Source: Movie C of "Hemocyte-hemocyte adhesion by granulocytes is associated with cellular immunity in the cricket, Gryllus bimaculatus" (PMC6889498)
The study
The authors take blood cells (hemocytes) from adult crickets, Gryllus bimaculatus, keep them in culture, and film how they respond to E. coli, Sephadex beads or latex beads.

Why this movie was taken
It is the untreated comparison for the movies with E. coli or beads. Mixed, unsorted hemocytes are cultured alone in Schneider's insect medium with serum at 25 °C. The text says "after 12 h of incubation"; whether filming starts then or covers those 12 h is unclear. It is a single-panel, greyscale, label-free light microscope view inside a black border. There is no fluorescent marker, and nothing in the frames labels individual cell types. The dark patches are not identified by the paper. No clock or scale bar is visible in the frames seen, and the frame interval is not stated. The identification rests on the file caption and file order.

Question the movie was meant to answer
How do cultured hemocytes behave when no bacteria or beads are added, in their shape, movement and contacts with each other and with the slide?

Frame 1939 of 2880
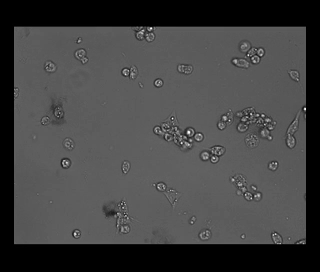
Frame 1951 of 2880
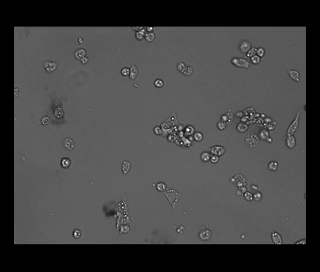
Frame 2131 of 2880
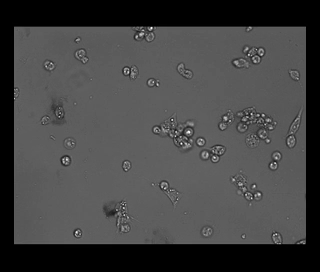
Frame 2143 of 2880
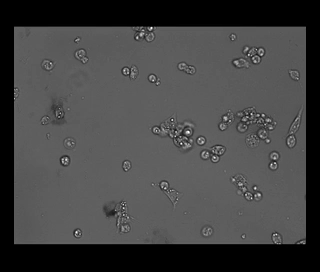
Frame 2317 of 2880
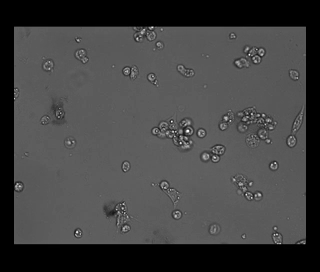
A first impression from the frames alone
Round cells hover beside the aggregate without visible contact, as if on an invisible leash. Seen: the right-hand cell stays about a cell width or less from the group for most of this span. It rises, moves outward, drops and returns in a small bounded loop, while loose cells and free specks pass through the field. A second cell arrives moving with the specks and then stops above the group, also with a gap. Free drift should carry them off, and firm adhesion to the slide should pin them. Inference: a thin process out of focus, a soft extracellular halo or clot fibrils, or rolling on weak slide adhesions. Known: insect hemolymph can form extracellular clot fibres. No such fibre is visible here.

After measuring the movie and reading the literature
Loose blood cell lingers beside a cell clump
In one film, one round cricket blood cell lingers beside a clump of cells, but it shows no visible gap in about two thirds of frames and its small wanderings are no more confined than random jostling among neighbours could produce, so an invisible leash is not shown.

Not testable here: flow, membrane stain, clot stain or high-resolution contact imaging. The cause of lingering is therefore open; what follows concerns 2 cells in 1 movie.

A round hemocyte does linger beside the central group. Tracking keeps it within 13.8 px, about 1.4 cell diameters, of its median place over frames 1886-2876, with stage drift under 1 px. A second round cell travels down at 0.41 px/frame and then stops above the group. Those parts of the first reading are right.

Two other parts are not. The gap is not steady: the right-hand cell's rim is within 1 px of another object in 65% of frames, 95% before frame 2300. Small gaps do dominate in 2301-2480 and after 2600, up to 5.5 px. Isolated and attached controls separate on this measure. The cell also leaves the aggregate at about frame 2306 and rests beside the lower trio around 2481-2600. And a filament is present: a faint straight strand joins aggregate and trio from about 1760 to 2475, with clearer processes earlier. No strand is seen attached to the right-hand cell; the second cell was not searched this way.

Does the bounded path require a leash? Mean squared displacement is linear and then flattens, as confinement would give, but one track can do so by chance. Leash-free walks are as compact in 15-20% of late-window runs and in 42-55% with neighbours as obstacles. Less favourable choices give 8% and 5.5%, and the second cell gives 1.7% or 18% depending on the step estimate. The method does detect two cells wobbling against others. One lone cell beside a single pale cell lingered, then left, travelling about 50 px.

The simplest account, inferred, is a loose rounded cell jostling among neighbours with weak intermittent adhesion. The simulations lack flow, and the second cell's stop suggests some holding, so a fine process or sticky material remains possible but unshown.

Movies 1 and 3 contain mobile, persistent tracks near clusters, but gaps were not tested there, and Movie 2 is uninformative. The source paper already describes moving cells and sticky nets, though not this event; sticky tethering and clot trapping are described in other insects. The lingering is real but ordinary; the steady standoff and invisible leash are not supported.

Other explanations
1. Short fine process or sticky net holding R or B (about 18%). For: the source describes nets; thin processes visible at frames 601-751 and 1146-1296 and the faint aggregate-trio filament; B's stop and its P=0.017. Against: no strand on R in co-moving medians; R not clearly more compact than chance; B's P is 0.18 with other steps, and apparent contact could hold it.
2. Soft halo or clot matrix (about 7%). For: clot trapping and sticky tethering known in other insects. Against: no fixed standoff, since gaps close below 1 px; no halo seen at this resolution.
3. Pure free drift with no holding (about 5%). For: random extent permits it for R. Against: B's stop, and R's lack of net drift.
4. Imaging artefact: stage drift, repeated frames and template drift rejected. Brief brightness jumps at 1096-1101, 2396-2401, 2446-2451 and 2721-2726 leave cell positions continuous.

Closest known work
Nearest: PMC6889498 (passages opened): same movie and culture; moving cells and sticky nets. Different: no tracking of single loose cells. What is left as new is only the measured lingering of 1-2 cells, which is ordinary.
PMC10321396 (passages opened): lepidopteran aggregates described as hemocytes tethered by viscous hemocytin; a possible sticky mechanism, not shown here.
PMC7023112 (passages opened): Drosophila clot matrix traps hemocytes; here no fibre is seen reaching R.
PMC11140058 (passages opened): cricket granulocyte extracellular traps after priming; nothing on confined motion in the passages read.
PMC5491521 (abstract opening only): confined Brownian motion of bacteria on reversible tethers; another system.
PMC3656870 (abstract opening only): elongated tethers in monocyte adhesion; analogue only.

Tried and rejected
Adaptive-template tracking drifted off R's centre and was replaced by a fixed radial template. Two obstacle simulations failed because the mask filled the field ('obstacles' P values in checks discarded); repaired in a check, with static obstacles and no flow. Flow from automatically linked specks was too contaminated by cell granules. Filament contrast is unusable where cell edges cross the line. The whole-history comparison mixes relocation with confinement (rg 13.7 px, null median 10.7) and neither supports nor excludes a leash. Absolute diffusion was not claimed: Movie C's scale and frame interval are not stated.

